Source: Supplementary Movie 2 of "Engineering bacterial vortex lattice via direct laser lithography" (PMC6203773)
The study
The authors put a dense suspension of swimming Bacillus subtilis (strain 1085) in a hanging droplet pierced by 3D-printed vertical pillars, 14 µm wide, and study how sparse obstacles affect collective swimming.

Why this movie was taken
It is the recording of Supplementary Movie 1 with an analysis overlay. Grey is the transmitted-light image (×10 objective). Pillars stand in separate square arrays of 4 × 4, giving 3 × 3 analysed regions each. Pillar spacing rises clockwise in 10 µm steps, from 50 µm (bottom, right of centre) along the bottom, up the left side, across the top, to 130 µm (right). The damaged 40 µm array (bottom right corner) is not analysed; the centre is pillar-free. Each coloured diamond is one region between four pillars, coloured by the instantaneous sign of rotation calculated from the measured flow: red clockwise, blue counterclockwise. Colour does not show strength. Played at half real speed; no clock or scale bar is printed.

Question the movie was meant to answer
How does the direction of rotation in each region compare with its neighbours and change over time, and does this depend on pillar spacing?

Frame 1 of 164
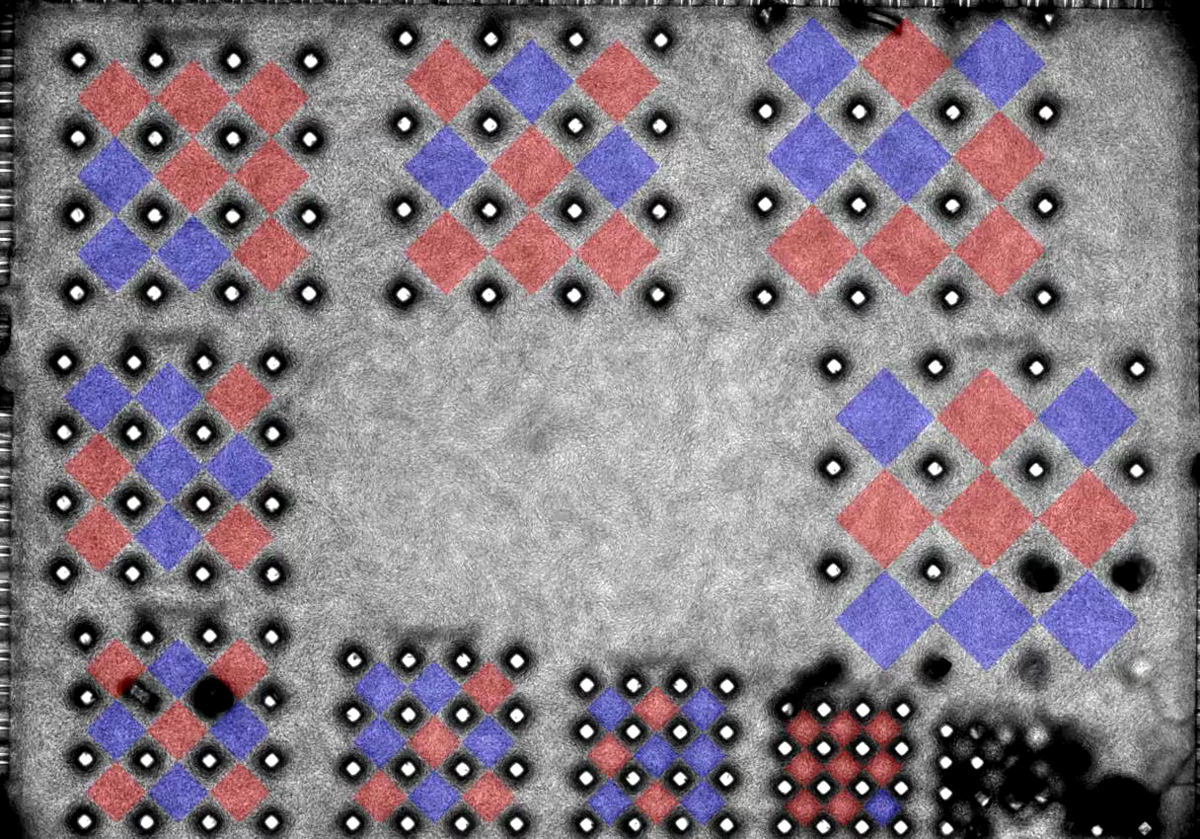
The system is a living fluid: Bacillus subtilis rods packed so densely that they swim together. Each cell is pushed by a rotating bundle of flagella, and in other dense suspensions crowding and hydrodynamic coupling align neighbours into jets and short-lived swirls tens of micrometres wide, known as bacterial turbulence. The pillars probably act passively, slowing the flow beside them and giving swirls places to settle. The experiment asks whether such sparse obstacles can hold swirls in place and set their handedness, and at which spacing. Two adjacent swirls turning oppositely move cells the same way through their shared gap, whereas same-handed swirls shear against each other.

In the pillar-free centre, the cells form a patchwork of finely streaked, locally aligned domains with no regular lattice, consistent with turbulence, though one still cannot show motion. The 80 µm array is already a complete checkerboard of alternating rotation, and the 60, 70 and 110 µm arrays each miss it by one region. The 90, 100, 120 and 130 µm arrays mix both directions in patches or rows, while eight of nine regions at 50 µm turn clockwise. Every region is assigned a sign however weak its rotation, so only persistence will distinguish stable vortices from chance patterns.

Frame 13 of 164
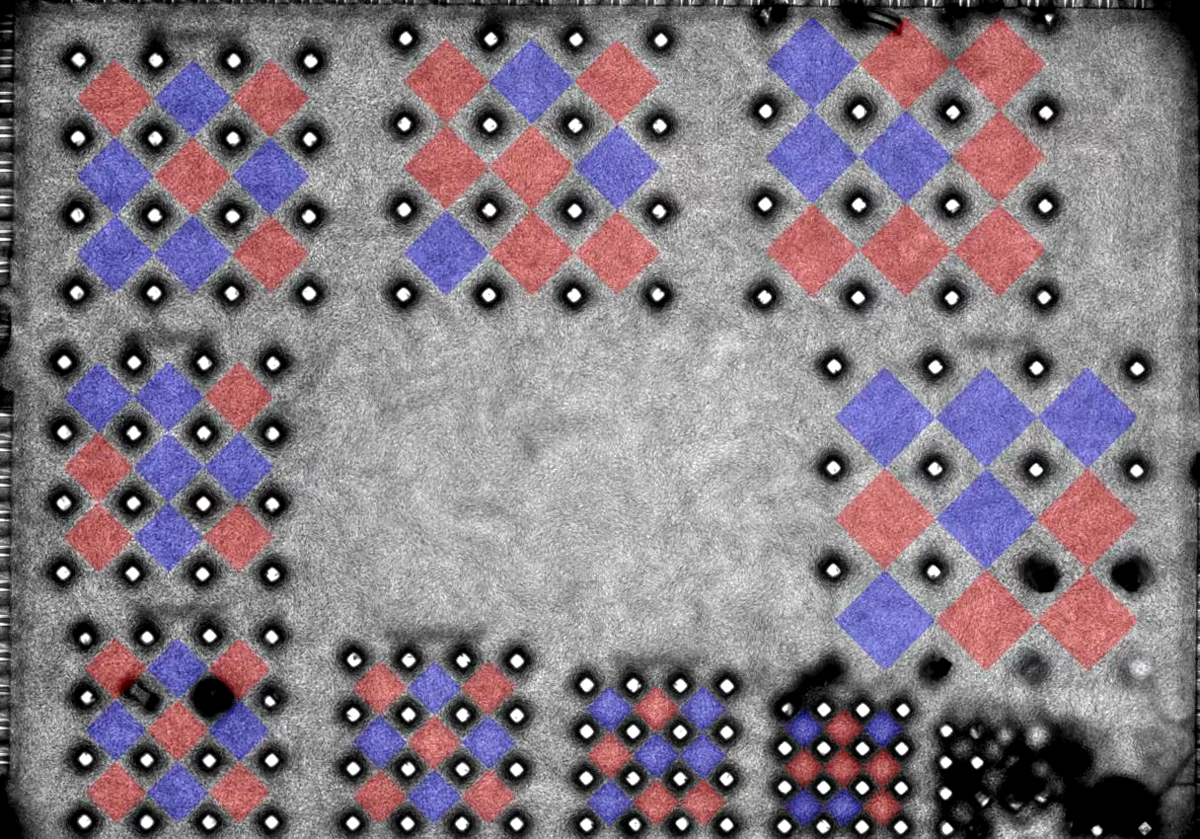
The swimming cells now differ between spacings in how long their swirls keep a direction. At 80 µm, all nine swirls hold the same alternating pattern throughout, so neighbouring flows probably reinforce one another like meshed gears and resist reversal. At 70 µm, the one mismatched swirl, a corner region that turned the same way as both its neighbours, reverses early, slips back for two frames, then settles from frame 7, completing the checkerboard. This fits coupling through the gaps, with cells escaping the shear between same-handed neighbours, though chance could explain a single flip.

The 60 µm array also completes a checkerboard, but only for a few frames: one side swirl flips back and forth and a corner then leaves the pattern. Two lasting reversals bring the 100 µm array within one region of a checkerboard, while the 110 µm array loses its near-match. That weakens any reading of its first pattern as settled order. At 50, 120 and 130 µm some regions reverse, a few only briefly, and at 90 µm one region flips and returns, without checkerboards forming. In the pillar-free centre, streaked domains keep rearranging, as expected of unpinned turbulence.

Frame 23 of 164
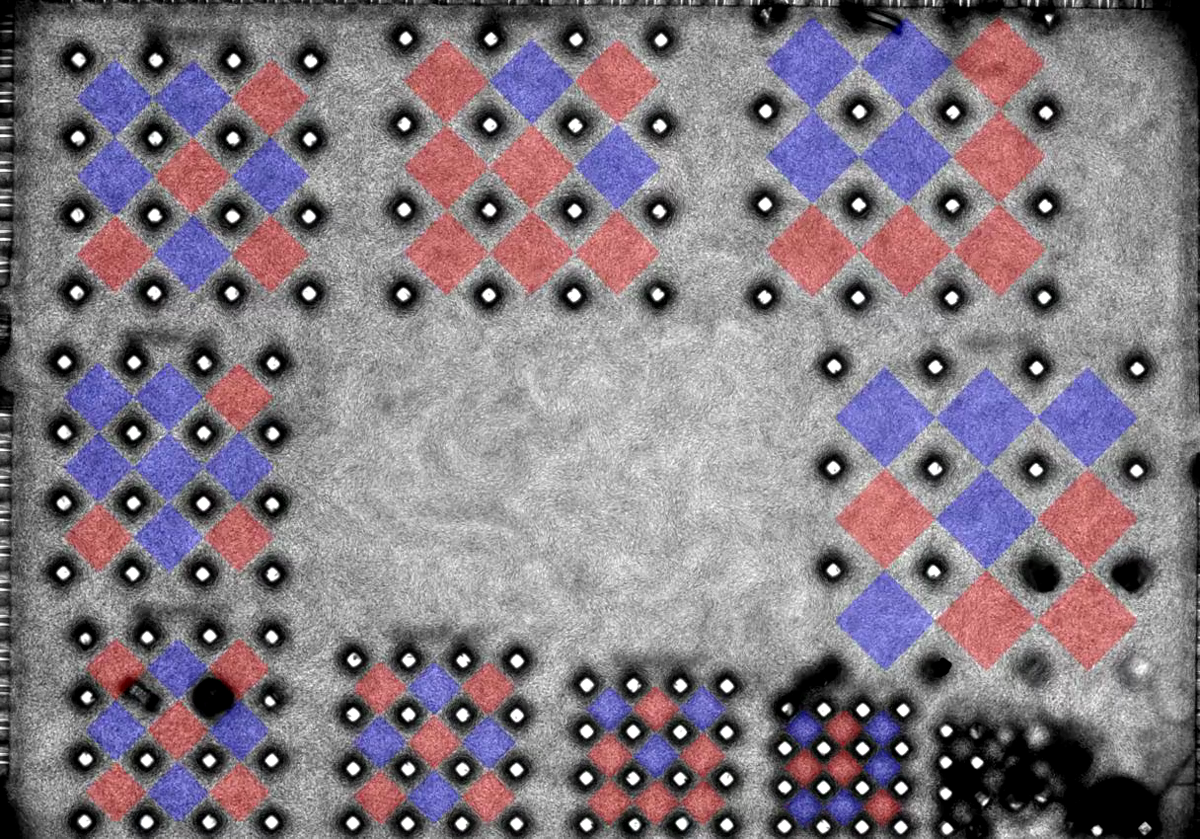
The swimming cells are keeping an alternating rotation at 70 and 80 µm: all nine swirls in each array hold their direction throughout. At 70 µm the corner swirl that reversed earlier has not gone back, so its switch looks less like a chance flicker and more like settling beside oppositely turning neighbours.

At 100 µm two corner swirls on the outer side change early, one joining the alternating pattern and the other leaving it. Order there is close but not locked; corners have only two neighbours in the array, so they are probably less firmly held. At 60 µm the upper two rows alternate, but the last row comes to turn entirely clockwise. Regions at 50 µm keep reversing, and one at 90 µm switches back and forth.

A reversal at 120 µm builds a block of four counterclockwise regions. At 130 µm no sign changes despite the mixed pattern, so my first note overstated persistence as a test: steadiness without alternation is not a vortex lattice, and may reflect slower change over larger regions.

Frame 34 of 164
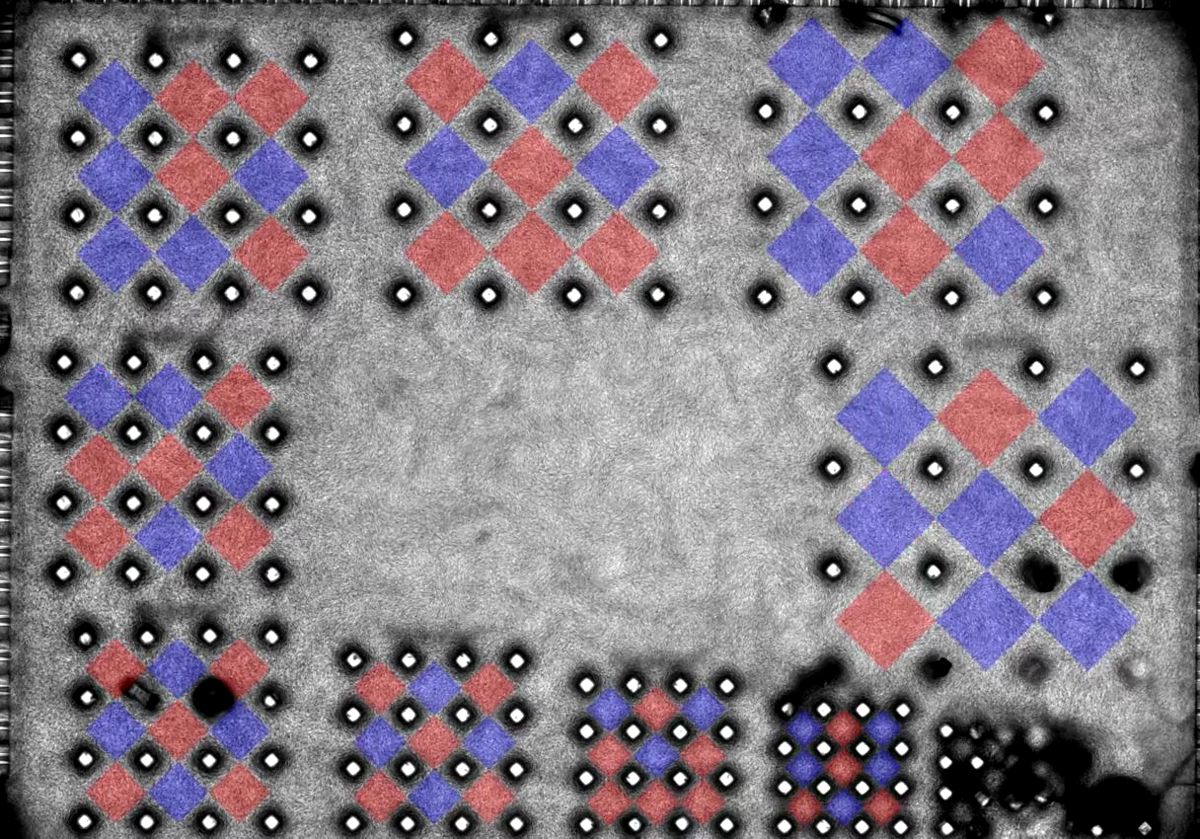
The swimming cells hold a lasting alternating pattern only where spacing probably matches the size of swirl they form on their own. At 70 and 80 µm all nine swirls again keep their direction. The 60 µm array ends unchanged, its last row still all clockwise.

At wider spacings a swirl probably fits its region loosely, so drifting or competing swirls can tip the net rotation. At 130 µm five regions reverse one after another without reaching a checkerboard, so the earlier steadiness there, which I attributed to slower change over larger regions, was only a lull. At 120 µm the counterclockwise block breaks up when its central region reverses. The 100 µm array loses two alternating members, while one reversal brings 110 µm back within one region of a checkerboard; such approaches come and go, suggesting weak coupling.

At 90 µm the centre joins the alternation but a side region leaves it. At 50 µm two reversals leave each row alternating, though two rows match; narrow gaps may suppress full swirls.

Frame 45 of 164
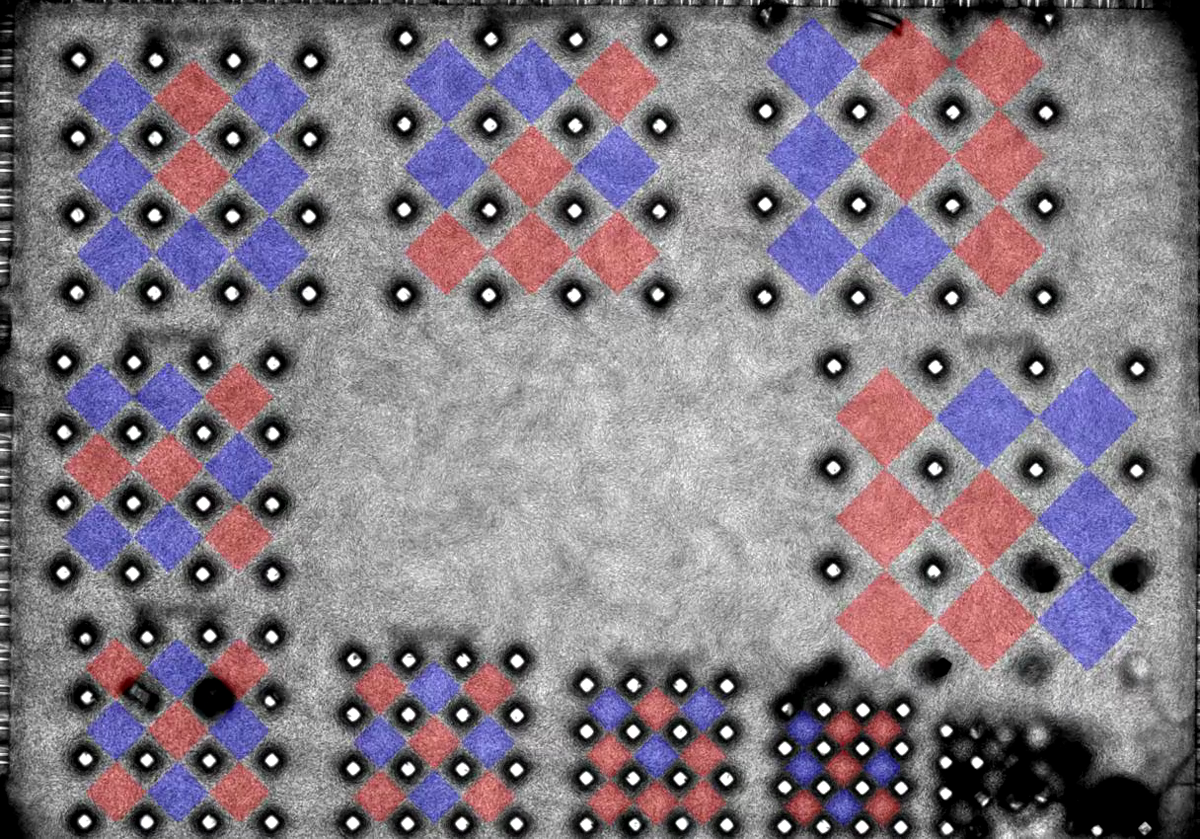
The swimming cells keep an alternating rotation at 70 and 80 µm without one reversal, while at wide spacing neighbouring swirls turn together. Six regions at 130 µm reverse in sequence, sorting the array into five clockwise and four counterclockwise regions, each set contiguous. At 120 µm three reversals similarly leave one side turning one way and the opposite side the other. Flow probably organises there on scales unrelated to the pillars, perhaps with a stream between blocks setting the sign on each side.

The 100 µm array now has seven counterclockwise regions, so the near-order I described earlier was transient. At 110 µm a corner reversal again breaks the near-checkerboard.

At 90 µm a lasting corner reversal leaves one outer column alternating internally but out of step with the other two, which alternate properly. This may be a boundary between two equally favoured checkerboards, like the out-of-step row persisting at 60 µm; chance remains possible. At 50 µm another corner reverses, breaking one row's alternation.

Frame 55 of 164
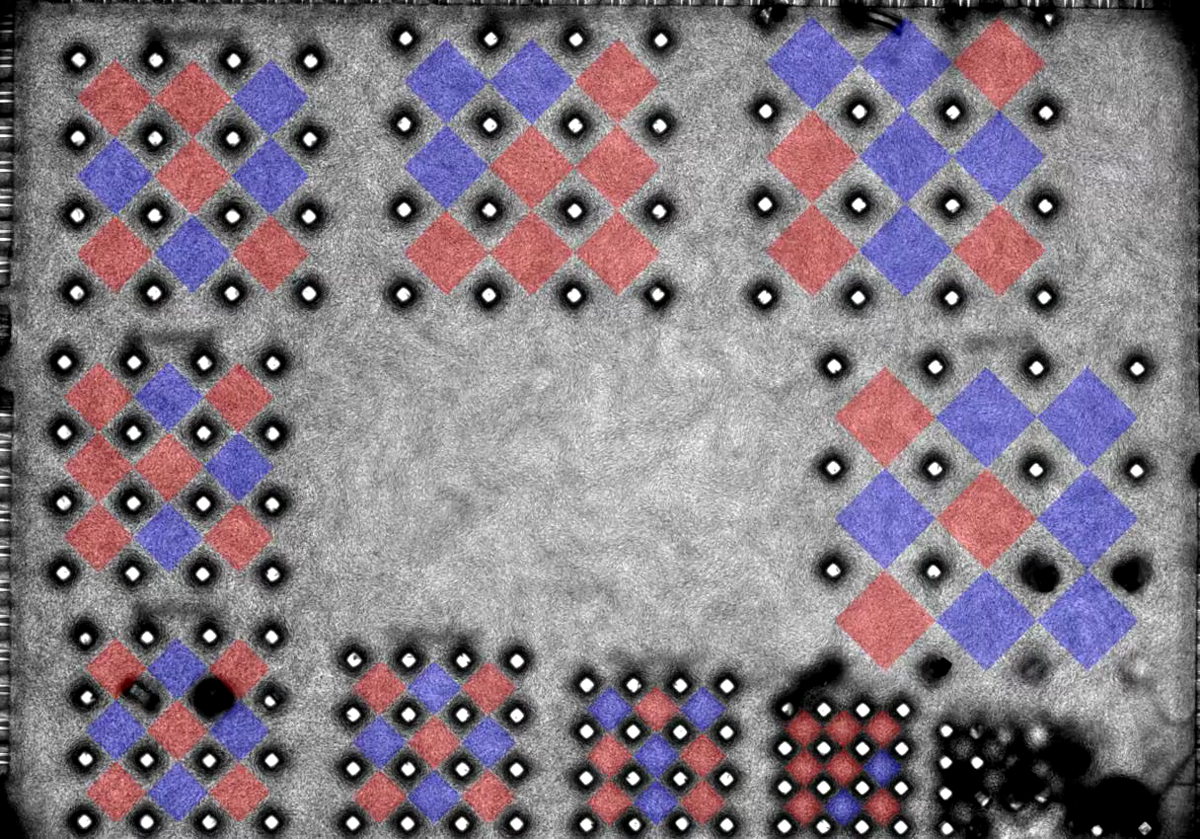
The swimming cells hold the same checkerboard at 70 and 80 µm, while at 90 µm they come within one region of one. There the two end corners of the out-of-step column reverse in turn, leaving only the region between them mismatched. Each corner now opposes the swirl in the next column but matches that middle region, so one shear contact is exchanged for another. The boundary between two checkerboards has shifted at its loosely held ends without any net gain in opposed contacts. At 60 µm the middle of the all-clockwise row reverses and stays reversed, so the row now alternates but matches its neighbouring row. This does gain one opposed contact, and it fits a boundary lying between the two rows.

At 100 µm three corners reverse, and at 130 µm two reversals break up the earlier blocks; both arrays end two regions from a checkerboard, and nine random signs would come that close or closer in about one case in six. The blocks I linked to larger-scale flow were therefore short-lived. Five regions reverse at 120 µm without alternation forming, and one at 110 µm switches back and forth. At 50 µm seven regions now turn clockwise.

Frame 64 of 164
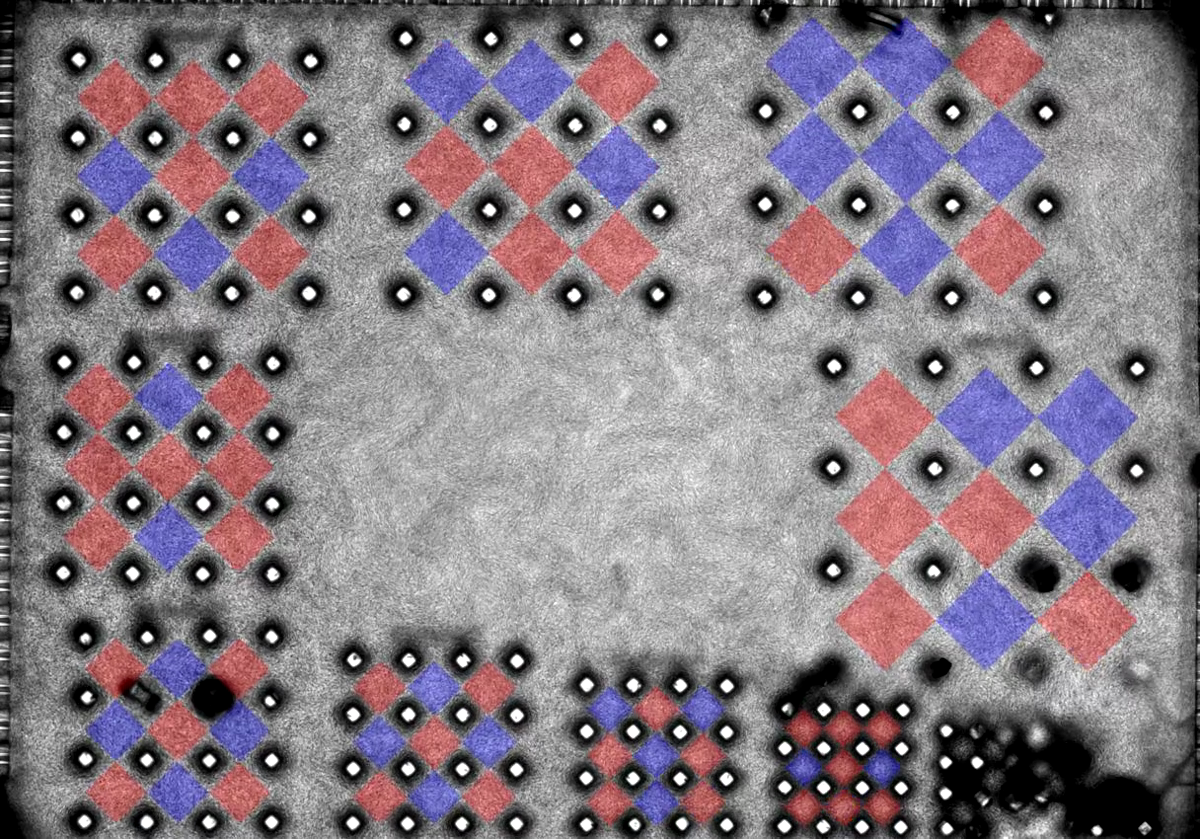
The swimming cells keep all nine swirls turning in alternation at 70 and 80 µm, and the 60 µm array holds its one out-of-step row, so from 60 to 80 µm no swirl reverses. At 90 µm order slips instead. Late in the interval the side region facing the mismatched one reverses, leaving the middle row all clockwise. That swirl had opposed all three neighbours and now matches them, which coupling through the gaps should resist, so 90 µm looks only marginally stable.

At 100 µm a corner swirl reverses to bring the array within one region of a checkerboard, but earlier near-matches there dissolved. Regions reverse one by one at 110, 120 and 130 µm without alternation forming, and a few flip and return, as if roaming swirls were tipping weakly held rotations. At 50 µm two side regions swap direction, which restores alternation across the middle row while keeping seven of nine clockwise. Flow there is weak, under a tenth of the pillar-free speed, and has almost no net circulation around the array, so crowded pillars damping the swirls explain the shared sign better than one larger vortex.

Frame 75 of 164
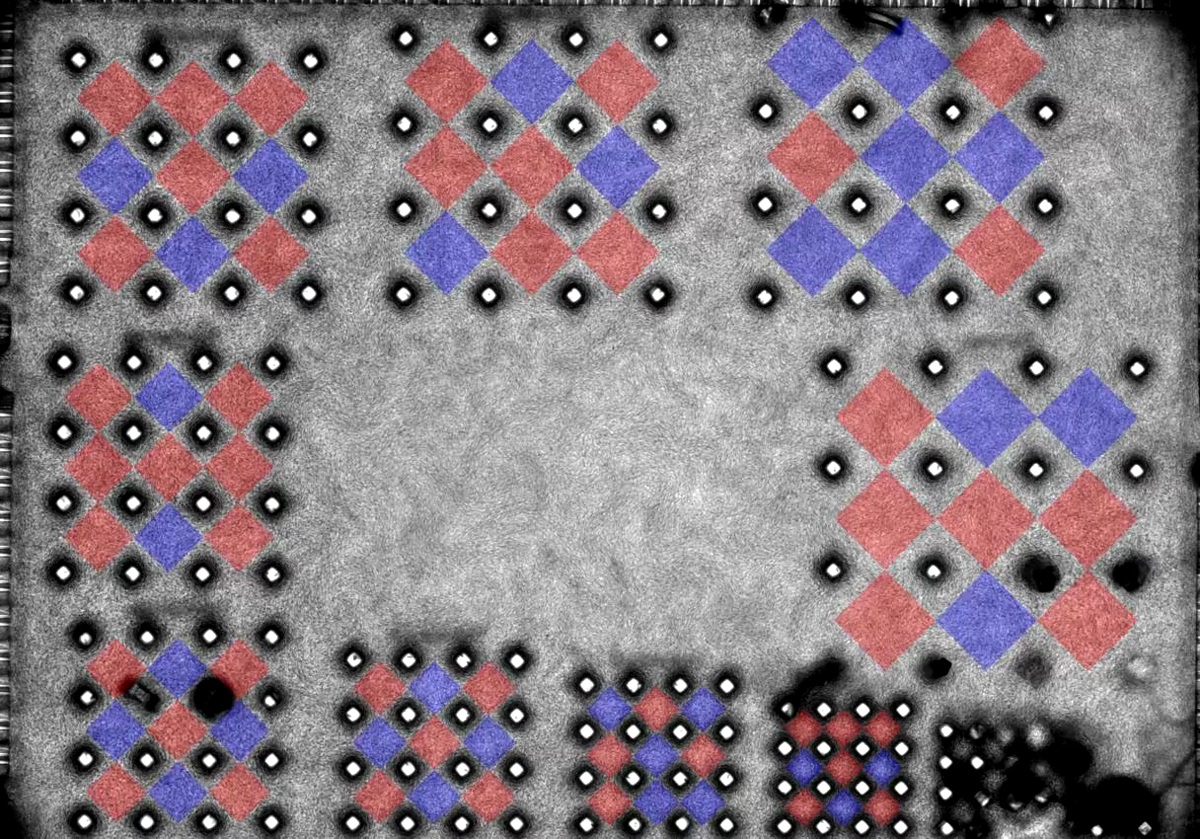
The swimming cells still keep every swirl alternating at 70 and 80 µm, but at 60 µm the order loosens where it was already frustrated. There, an end corner of the out-of-step row reverses early and ends reversed; it now opposes the swirl in the next row but matches its own row neighbour. One shear contact has been exchanged for another, so the corner probably had little holding it either way, as expected at a boundary between two checkerboards.

At 100 µm the cells end one region short of a checkerboard, and one corner that flips twice recovers each time, hinting at some restoring coupling. At 90 µm the all-clockwise middle row persists, so even a mismatched pattern can last. At 110 and 130 µm a single region reverses, and at 120 µm two end reversed while a third flickers; none of these arrays approaches alternation.

At 50 µm a side region ends counterclockwise and the middle row keeps its alternation, leaving the array one short of a checkerboard. Even these damped flows therefore lean toward opposed neighbours, though regions at this spacing have rarely held for long.

